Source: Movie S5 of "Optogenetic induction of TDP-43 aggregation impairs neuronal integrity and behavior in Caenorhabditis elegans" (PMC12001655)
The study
The authors made C. elegans that express, in all neurons (rgef-1 promoter), human TDP-43 fused to mCherry and to Cry2olig, a plant protein domain that clusters under blue light ("opto-hTDP-43"). They compare worms kept in the dark with worms exposed to blue light, and test neurons and behaviour.

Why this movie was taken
It belongs to a test of mechanosensory function by gentle touch. It shows opto-hTDP-43 worms cultured in dark conditions; companion movies show wild-type worms in the dark or after light, and opto-hTDP-43 worms after 72 h of blue light from the L4 stage. Single transmitted-light view of worms on a plate; no fluorescence is shown, so mCherry is not seen here. A thin touching tool on a dark holder enters from the right; what it is made of is not stated in the main text. The blue shapes at the left are not explained. Frame interval, real duration, scale and the exact age of these worms are not given.

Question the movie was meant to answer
How, if at all, does an opto-hTDP-43 worm kept in the dark respond to gentle touch?

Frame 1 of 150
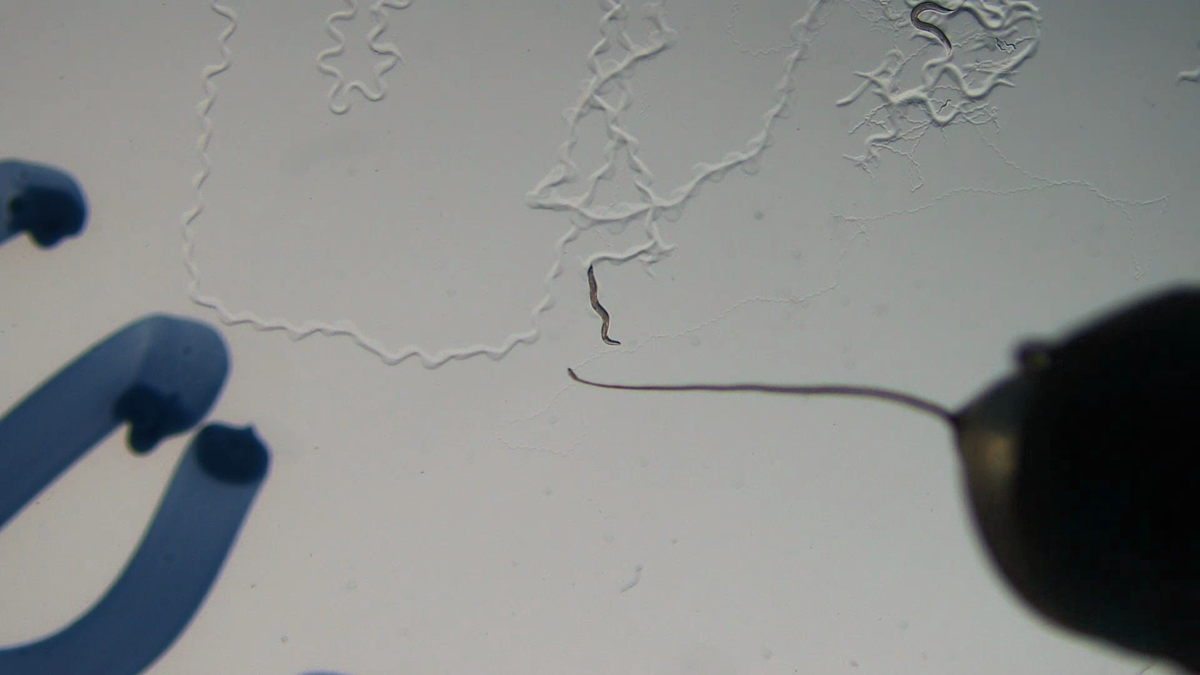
Gentle touch tests a short reflex circuit in the worm. From other work, six touch receptor neurons lie along the body wall, and their MEC-4/MEC-10 channels open when the cuticle is indented. The anterior cells (ALM pair, AVM) drive reversal mainly through the interneurons AVD and AVA, while the posterior PLM pair drives forward escape through PVC and AVB. A- and B-class motor neurons then bend the body wall muscles for backward or forward crawling. Because rgef-1 is pan-neuronal, opto-hTDP-43 should be present at every neuronal step. In the dark Cry2olig should stay largely unclustered, so this worm tests whether carrying the protein, without light-driven clustering, leaves the reflex working.

The worm has not yet been touched: the tool tip lies just beyond one end of its body, with a clear gap. Its shallow bends fit a crawling posture, though one frame cannot show whether it is moving. A groove in the plate surface meets the opposite end, so the end nearer the tool is probably the head, if it arrived by crawling forward. Regular, wave-like tracks nearby show that worms on this plate can propagate body bends, although which animal made each is unknown. A second worm lies among dense tracks, away from the tool.

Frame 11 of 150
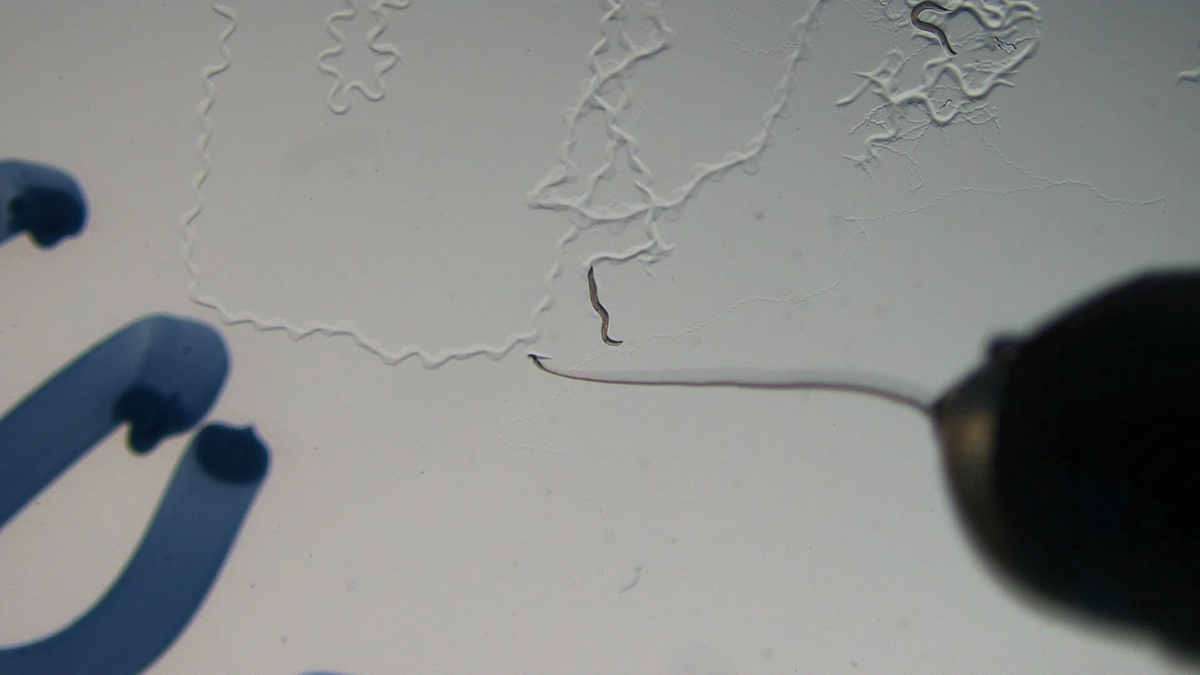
The targeted worm is creeping slowly toward the tool's side and has still not been touched. Its body slides along its own bends by about 3% of a body length, and the far end pulls out of the groove it lay in. Forward crawling on a plate leaves just such a groove behind the tail, so this supports the earlier guess that the end nearer the tool is the head. That end also looks paler, as expected where the pharynx replaces the dark gut. The tool has swept past it without reaching the cuticle, so the touch receptor neurons have probably had no direct stimulus.

The second worm also slides a few percent of its length along its bends, so slow spontaneous crawling is visible in both adults. Low forward drive, through AVB and the B-class motor neurons in other work, would explain the target's pace. This baseline matters: a touch-evoked reversal should now appear as a change of direction and not only as a start of movement.

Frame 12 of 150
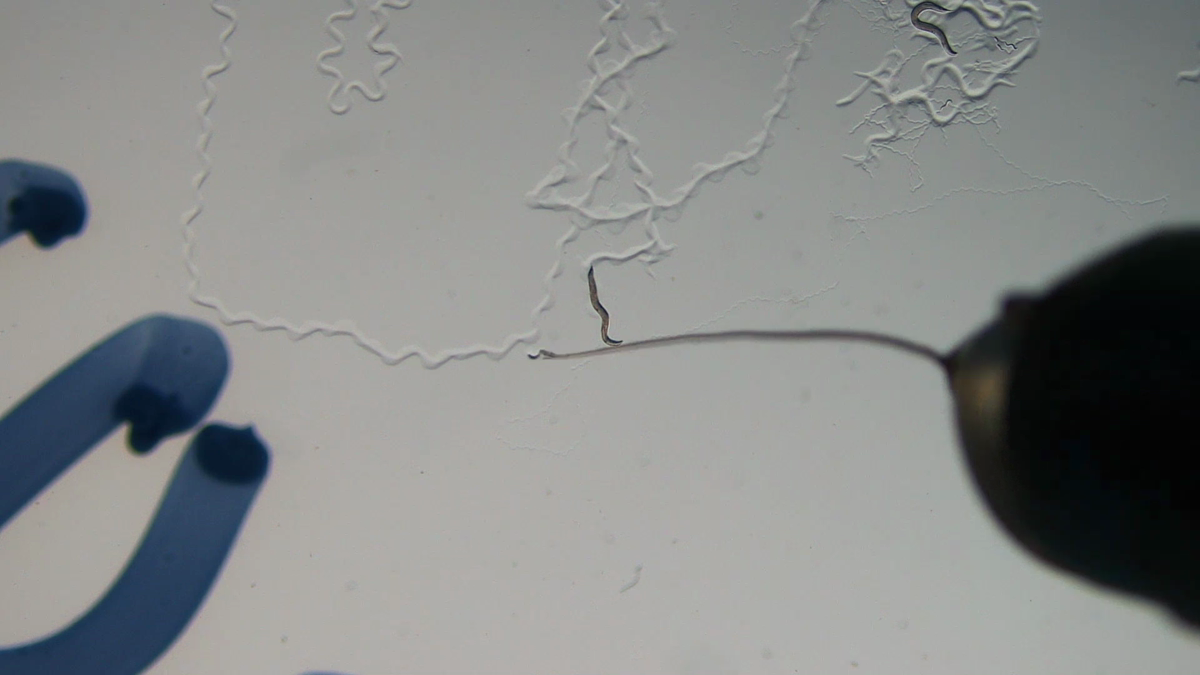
The targeted worm has not yet reacted, and it may now be about to receive its first mechanical contact. The tool's shaft has swung up beside the end nearest it and is still out of focus, so it probably hovers above the cuticle. That end shows no visible dent or displacement, and the body bends match those of the previous frame, so no reversal has begun.

The site matters: if this end is the head, as suspected, contact at its very tip would probably engage nose-touch neurons such as ASH, FLP and OLQ, which in other work also drive reversal through the command interneurons (PMC3145979), whereas contact further back would favour ALM and AVM. Only one frame has passed, and sensory transduction, synaptic relay and muscle contraction take time, so the absence of movement is not yet evidence of a failed reflex.

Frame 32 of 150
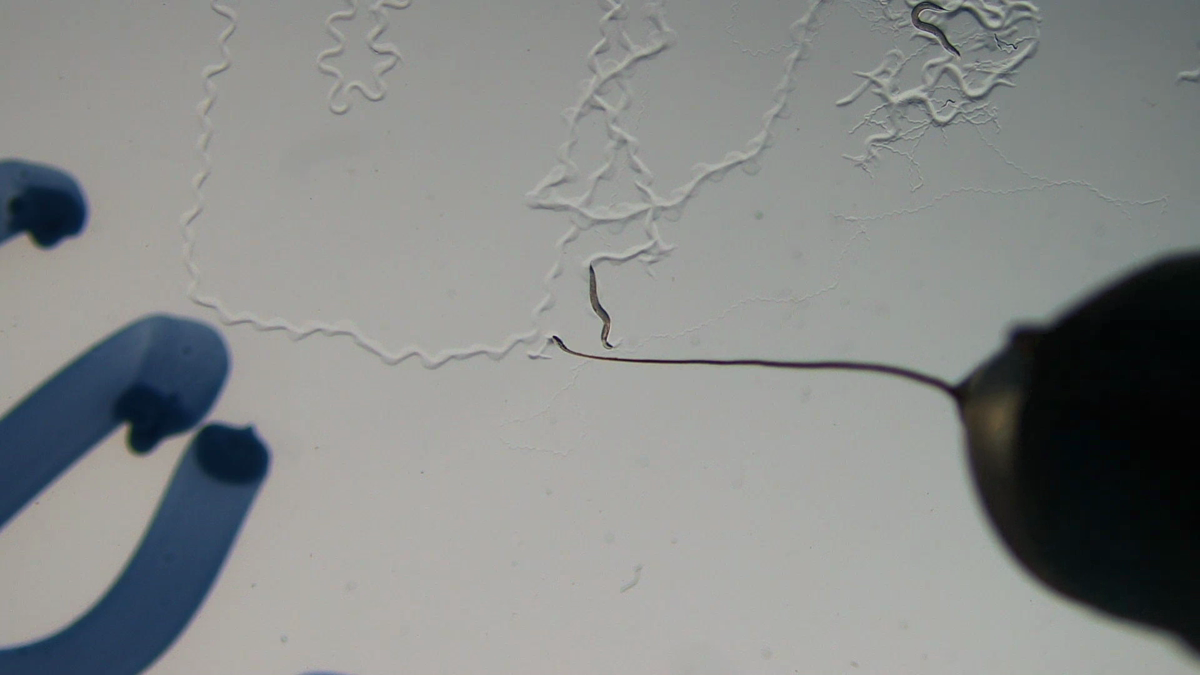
The targeted worm has probably been stroked on its head and has reversed. From about frame 14 to 24 the tool's shaft lies in focus across the front fifth of the body, at the base of the head's bend and near its tip. Over that time the whole body slides further toward the tool, by about 7% of a body length, through its own crawling, drag by the tool, or both. As the shaft slips off the head, around frames 24 to 26, the movement flips: within about six frames the body slides back by a similar distance, the far end re-enters its groove, and the head pulls back, leaving a fresh curved groove ahead of it.

This change of direction just after contact is what an anterior touch reflex should produce: from other work, ALM and AVM inhibit PVC/AVB and excite AVD/AVA, switching forward drive to backward drive (PMC3614513). Contact spread behind the nose tip favours these neurons over nose-touch cells alone. Some of the return could be recoil of a body the tool had pulled, so continued backward movement with the tool clear is needed to show that muscles drive it. The second adult creeps forward by about 4% of its length.

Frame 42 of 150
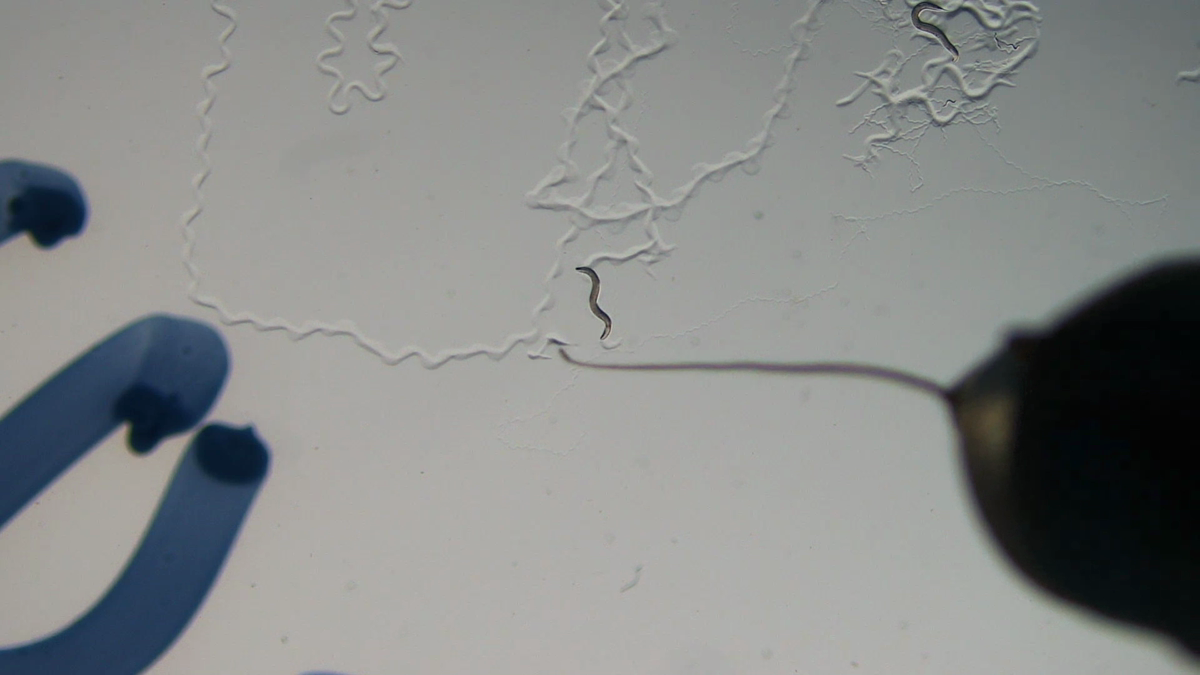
The targeted worm is crawling backward away from the tool, so the reversal seen at the end of the stroke is a real motor response and not only recoil. The body slides by about 12% of its length, well past where it lay before the touch. The head withdraws from its curved groove, and the far end, probably the tail, advances and turns aside from the old groove. The body's bends deepen, as expected if body wall muscles contract alternately on the two sides. The tool rests clear of the worm and then lifts out of focus, so it cannot be pulling the animal.

This probably means that sensory input reached AVD/AVA and the A-class motor neurons, which drive backward crawling in other work. The pale region now showing clearly behind the retreating tip fits a head with a pharynx, which strengthens the head assignment. The tail leaves the groove, probably because its bend now turns the other way; that does not argue against reversal. A spontaneous reversal that happened to coincide with the touch cannot be excluded from one trial. The second worm creeps only slightly.

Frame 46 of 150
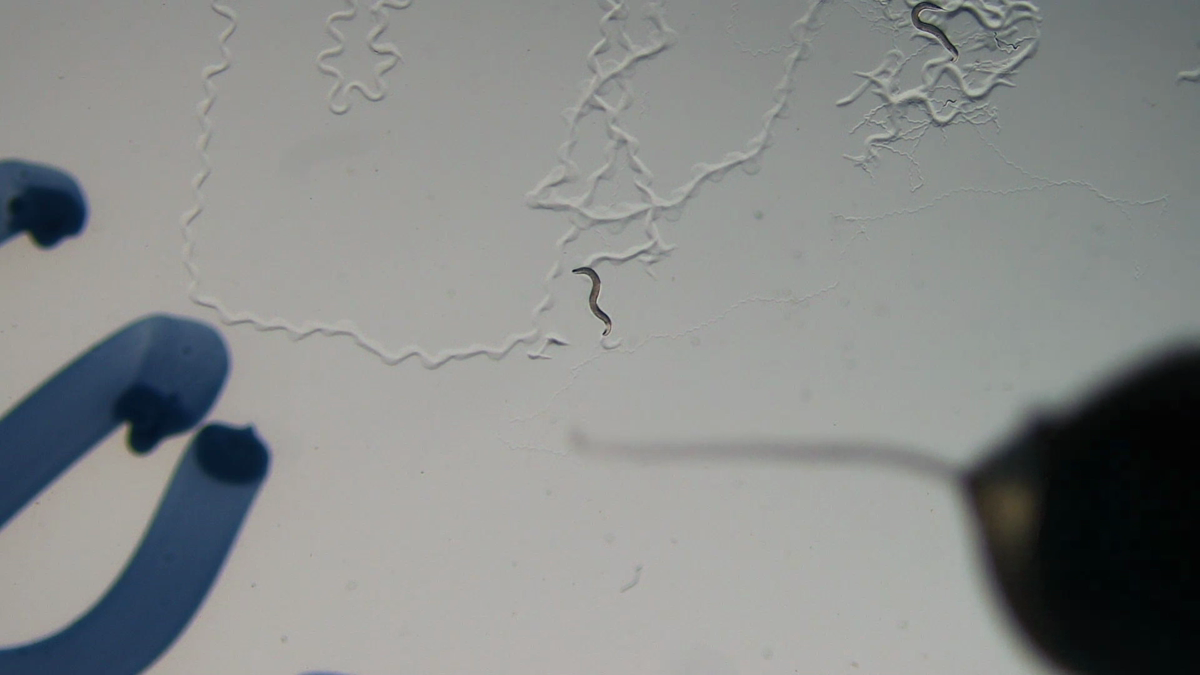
The targeted worm keeps backing away from the touch, now with the tool lifted off the plate and no longer able to push it. The tail end reaches slightly further to the side, and the head pulls a little further from the curved groove it left. The shift is about 4% of a body length in four frames, the same pace as over the previous interval, so backward drive has not weakened as the tool withdrew.

Movement that outlasts contact fits motor circuits that, once switched on, sustain themselves: in other work AVA activity maintains backward locomotion, and A-class motor neurons oscillate on their own (PMC5780044). The bends stay in place on the plate while the body slides through them, which is normal crawling with little slip. Without a frame interval the true speed cannot be judged. The second worm stays almost still, which argues against a plate-wide disturbance as the cause.

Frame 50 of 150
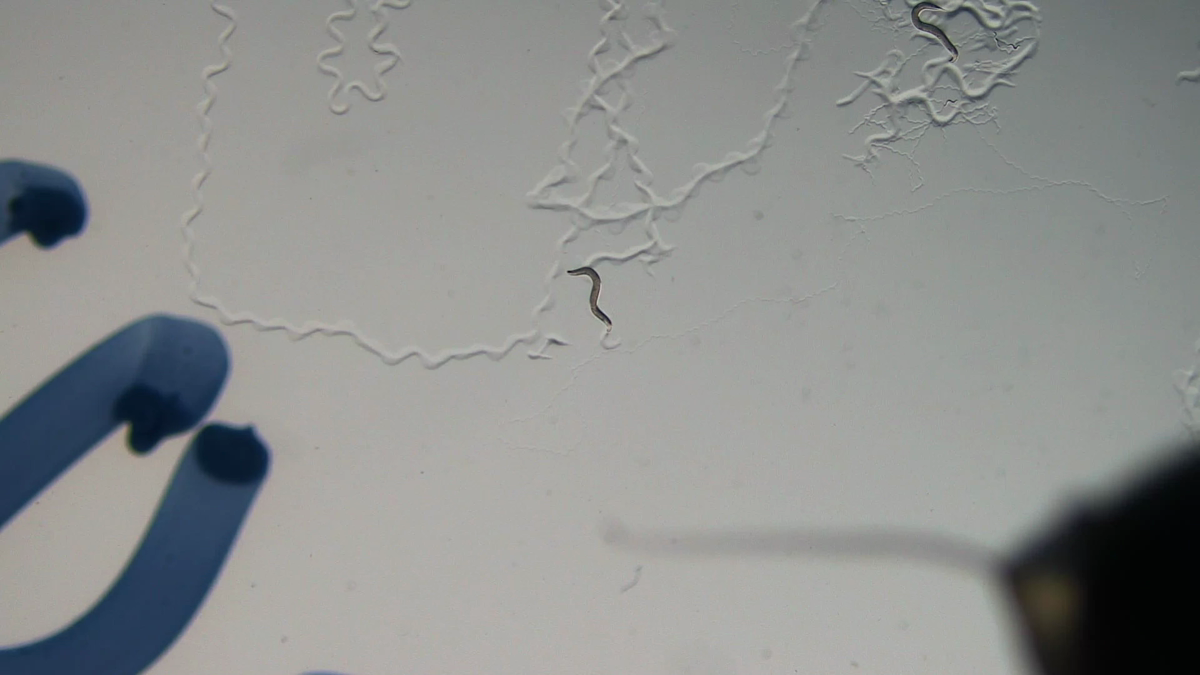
The targeted worm keeps crawling backward, gaining about 5% of a body length in four frames while the tool retreats further. The tail extends to the side as the head pulls clear of its curved groove, and the midbody bends stay almost fixed relative to the plate. The body is therefore sliding through its own curves, which means that bending waves are passing from tail to head and giving traction with little slip. That requires coordinated motor neuron and muscle activity, so this dark-kept animal can still generate backward locomotion while presumably carrying opto-hTDP-43.

The continued motion without further contact fits a sustained touch-evoked reversal, although one trial cannot exclude a spontaneous one. The retreating tip is narrow and almost transparent, as expected of a nose in front of the gut, and the animal was creeping that way before the touch; both fit a head being withdrawn. The second worm has not visibly changed.

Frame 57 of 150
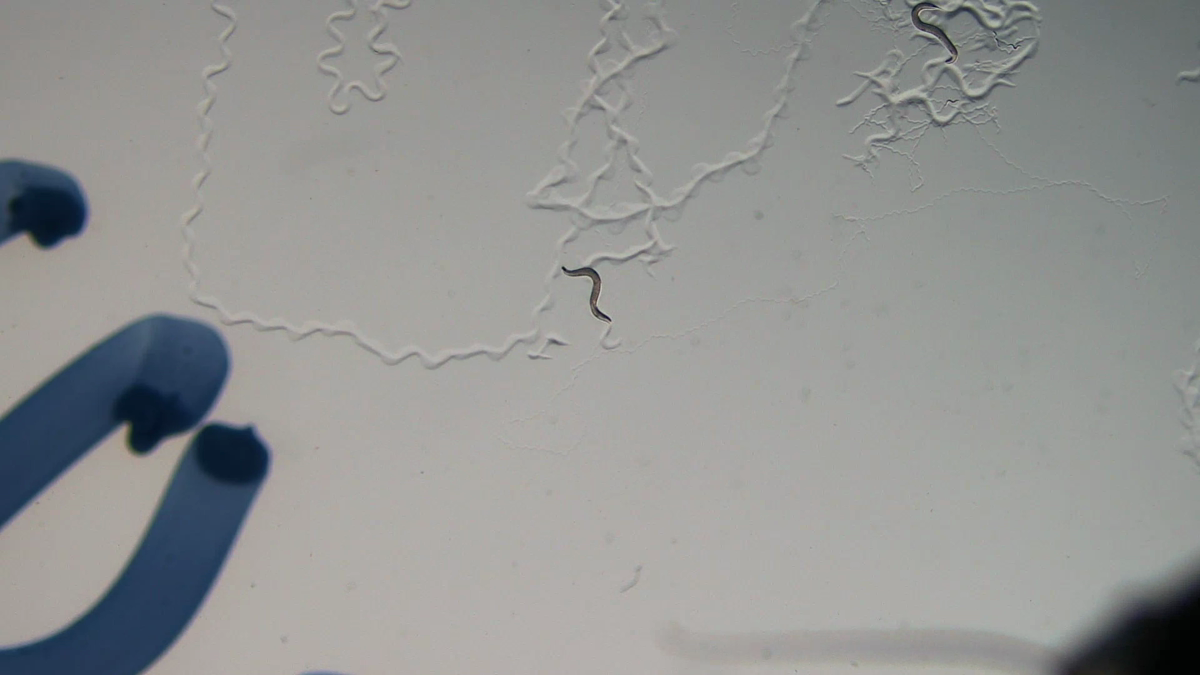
The targeted worm keeps backing away while the tool moves still further off, so its motor circuit is sustaining movement without renewed touch. The tail advances by less than a tenth of a body length and its tip now curves back the other way, while the head draws a little further out of its groove. The counter-curve is probably the start of a new body bend, made as muscles on the opposite side contract. Because the midbody curves again stay nearly in place on the plate, the animal seems to be feeding its body through them.

A bend beginning at the tail is what reversal requires: in other work A-class motor neurons act as a chain of local oscillators whose waves run from tail to head (PMC5780044). The pace stays close to that of the preceding intervals, with no sign of early failure in a worm presumably carrying opto-hTDP-43. The second worm creeps forward by about 3% of its length, so it is not immobile.

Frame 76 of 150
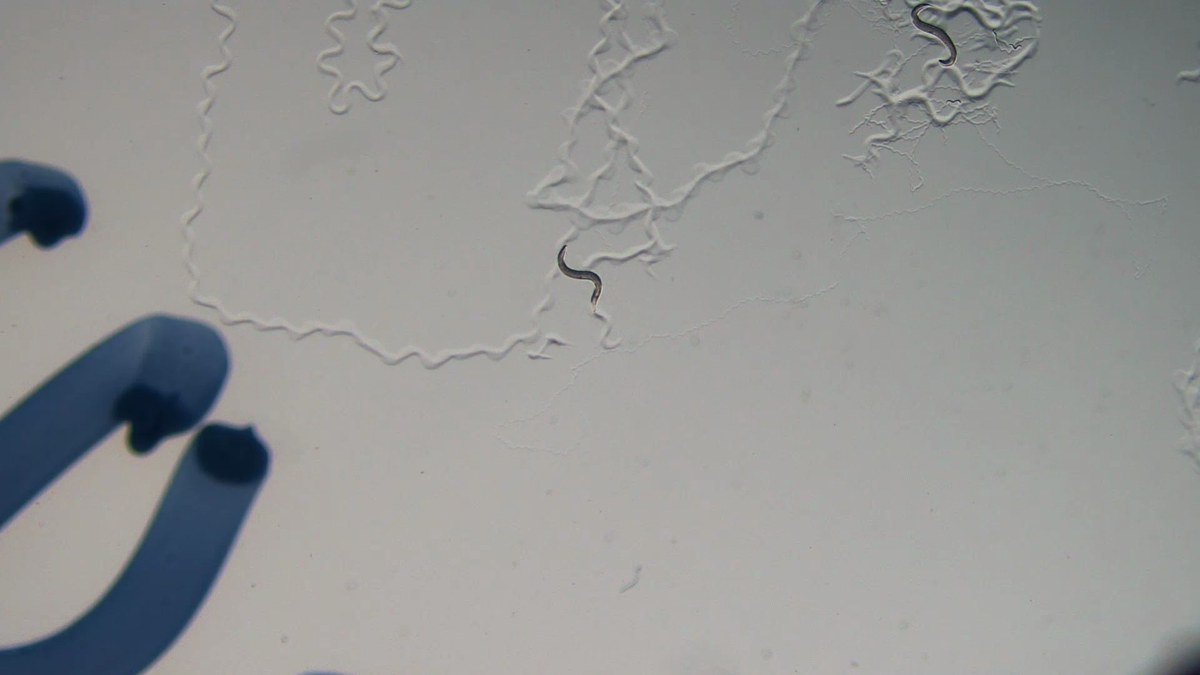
The targeted worm has carried its reversal through to a full, propagated backward bend. The counter-curve suspected earlier has grown: the tail swings round and extends away from the head, while the body in front of it follows through the existing curves. The body has slid by about a quarter of its length, slightly faster per frame than before, and the withdrawing head leaves a wavy groove that records the animal's own path. Such travelling bends need alternating contraction of dorsal and ventral muscle, driven by cholinergic excitation and GABAergic inhibition in other work, so this output works in this dark-kept animal.

The tool's shaft has left view, leaving only a corner of its holder, so no further touch is driving the movement. The pace shows no late build-up: backward drive has been strong since soon after contact, which fits an evoked reversal better than a gradual spontaneous restart. The tail now turns toward the older tracks. The second worm creeps forward along its bends by about 6% of its length, and a small larva beside it also shifts along its fine track.

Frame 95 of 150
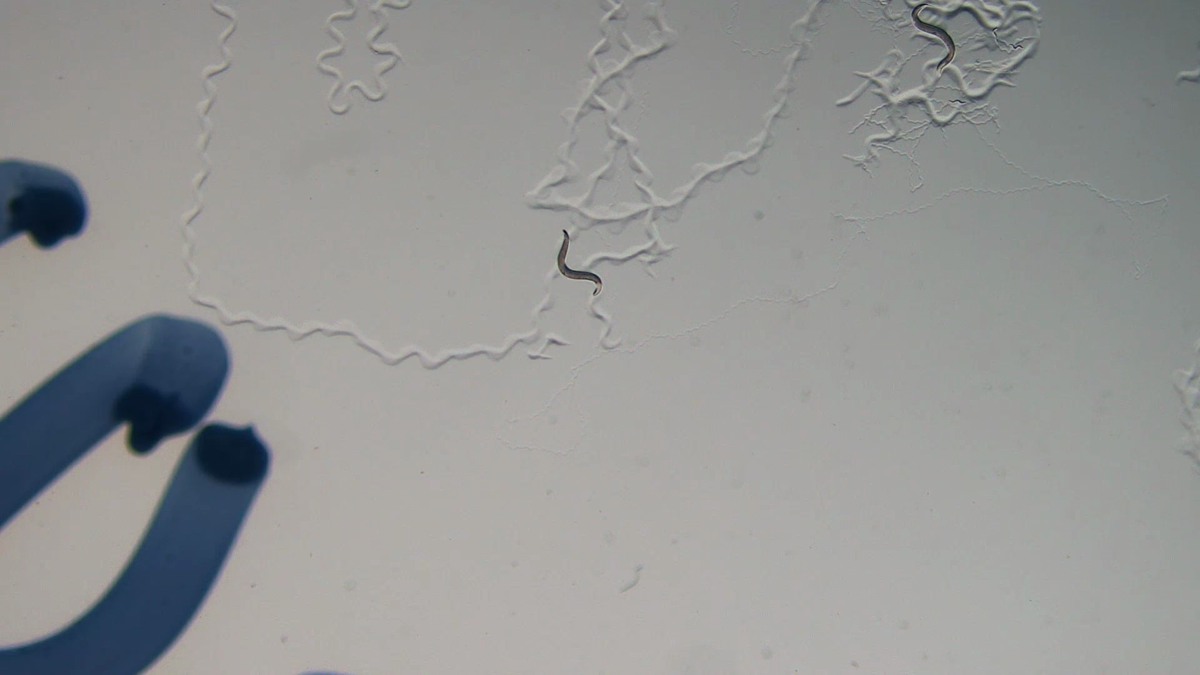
The targeted worm keeps backing in the same direction with no tool to drive it, so its locomotor circuit is sustaining an unbroken reversal. The body slides by about a sixth of its length, down from a quarter in the previous, equally long interval, so backward drive has probably eased. The tail straightens out of its deep curve and then flexes slightly the opposite way at its tip, while the head follows the body through nearly fixed bends. That alternation suggests that the muscle bending the tail is relaxing as its opposing partner contracts, seeding the next wave.

No pause or change of direction is visible. In other work a touch-evoked reversal can run for several body bends before the animal resumes forward movement, often through a deep ventral turn (PMC3614513); no such turn has begun here. The tail tip is reaching an older track, which may now guide its path. The second worm creeps forward by about 6% of its length, much less than the target but spontaneously.

